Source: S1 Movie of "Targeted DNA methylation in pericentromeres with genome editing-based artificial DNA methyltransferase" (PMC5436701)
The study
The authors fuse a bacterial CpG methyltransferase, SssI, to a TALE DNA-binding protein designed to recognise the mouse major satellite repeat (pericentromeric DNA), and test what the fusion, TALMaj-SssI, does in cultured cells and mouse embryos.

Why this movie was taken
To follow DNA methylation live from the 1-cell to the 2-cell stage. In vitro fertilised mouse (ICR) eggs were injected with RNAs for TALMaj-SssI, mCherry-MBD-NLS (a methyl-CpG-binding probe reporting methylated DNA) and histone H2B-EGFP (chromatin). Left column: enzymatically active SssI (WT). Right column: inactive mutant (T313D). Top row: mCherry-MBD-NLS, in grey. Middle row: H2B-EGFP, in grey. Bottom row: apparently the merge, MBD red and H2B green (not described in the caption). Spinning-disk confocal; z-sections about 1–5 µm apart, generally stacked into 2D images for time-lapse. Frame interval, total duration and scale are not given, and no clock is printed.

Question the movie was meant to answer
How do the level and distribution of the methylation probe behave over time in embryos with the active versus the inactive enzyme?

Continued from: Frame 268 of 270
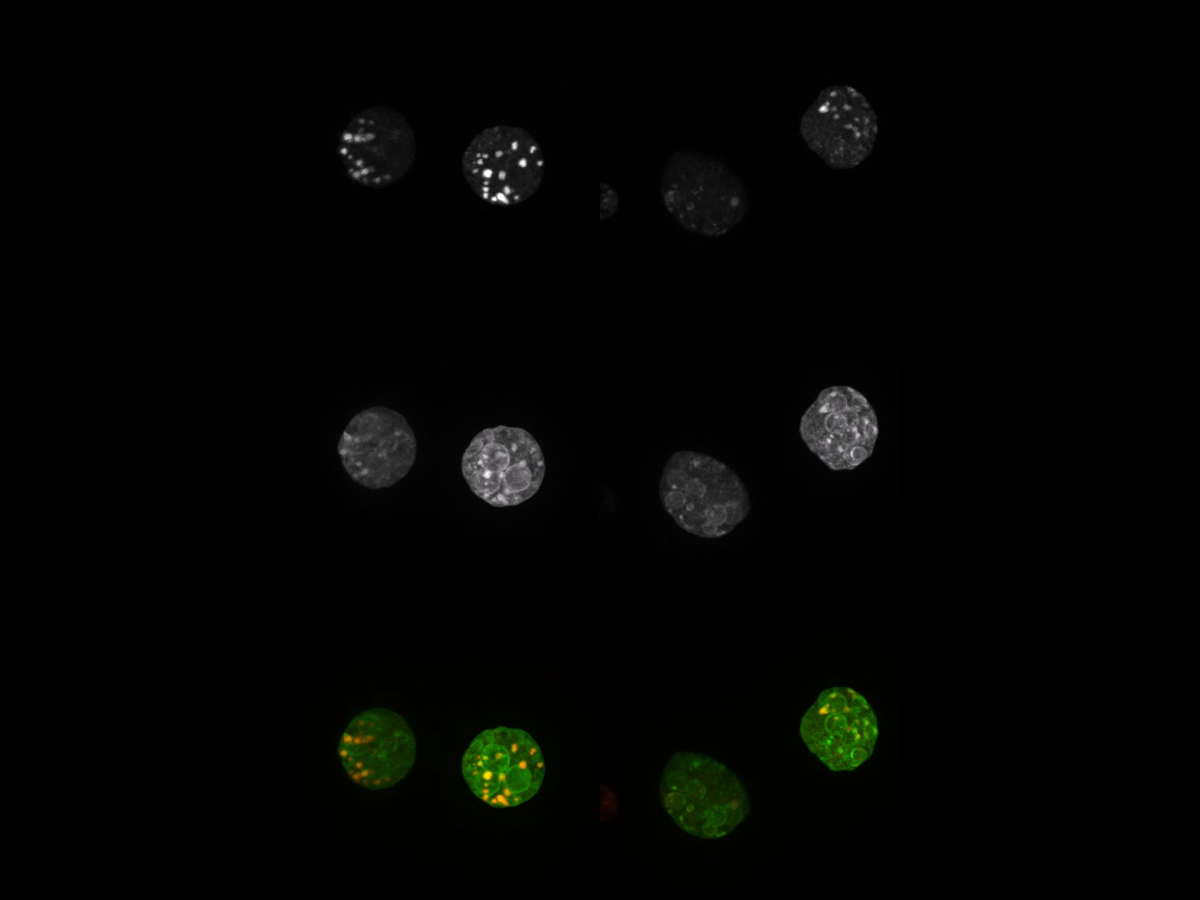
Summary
Each group shows one zygote, in which two pronuclei pass through first mitosis and form two daughter nuclei. At frame 1, MBD marks the smaller, probably maternal pronucleus more than the larger one, and by frame 87 it also gathers around the larger one's nucleolar precursor body. Meanwhile the pronuclei approach; the active-enzyme pair touches at about frame 70.

The active-enzyme chromosomes condense around frames 99–123 and align by 144; the inactive-enzyme zygote condenses later. Both split by 170 and are widely separated by 173. Active-enzyme MBD foci lead toward the poles, fitting methylated pericentromeric satellite on telocentric chromosomes.

Nuclei reform by about 179 (inactive) and 182 (active), then swell. From about 190 the sister nuclei move back toward each other. By 206, MBD clumps resolve into foci, many matched to dense H2B. Nucleolar bodies lose H2B around 217–227, leaving rims. The pattern is stable at 268. The probable mechanism is that the TALE domain brings SssI to satellite, SssI methylates it, and the mark travels with the chromosomes.

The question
The movie answers this partly. Distribution is fairly clear: with active enzyme, MBD concentrates in strong foci at probable pericentromeres (frames 144–173) and persists in bright two-cell foci (206–268). With inactive enzyme, foci exist but are mostly weaker, with a few bright exceptions; its maternal-like set is labelled more evenly along the arms. The strongest evidence is the contrast between the brightest chromatin and the typical level within one frame: about 4 against 2.5 on metaphase and early anaphase chromosomes, and about 8 against 4 in the clearer two-cell nuclei at 227. Saturated active foci make these differences underestimates.

Level is only partly settled. The columns probably share one display scale, so the brighter active-enzyme foci in the same frame are meaningful, but their change over time is confounded by rescaling, bleaching and depth, and probe dose may differ. Before mitosis the groups differ little beyond stronger clumps in the active larger pronucleus (87). With one embryo per group and no sequencing, the movie supports SssI-dependent satellite methylation but cannot measure its amount or exact sites.

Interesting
1. The larger, probably paternal pronuclei gain perinucleolar MBD between frames 1 and 87 with either enzyme. This could be late probe import, satellite gathering at the nucleolar body, or methylation change. The gain is clear, its cause uncertain. Allele-specific bisulfite sequencing in hybrid zygotes and satellite DNA FISH would separate these.

2. H2B-EGFP fills the nucleolar bodies, then clears at about 217–227 in the two-cell nuclei; a smaller, partial loss occurs in the smaller pronuclei by frame 22. Excess histone may be stored there and then used during replication. I am confident of the two-cell clearance, not of its cause. EdU labelling, replication inhibition, lower H2B doses and photobleaching could test this.

3. The active-enzyme zygote takes about 50 frames from envelope breakdown to anaphase, the inactive one about 29, and the active daughters reform nuclei slightly later. Shifting the columns to align anaphase would not create a difference in duration, if frame intervals match. Extra centromeric methylation might slow mitosis, although clean segregation argues against severe harm. Confidence is low, with one embryo per group. Timing many sibling embryos, with graded enzyme doses and a checkpoint reporter, would test it.

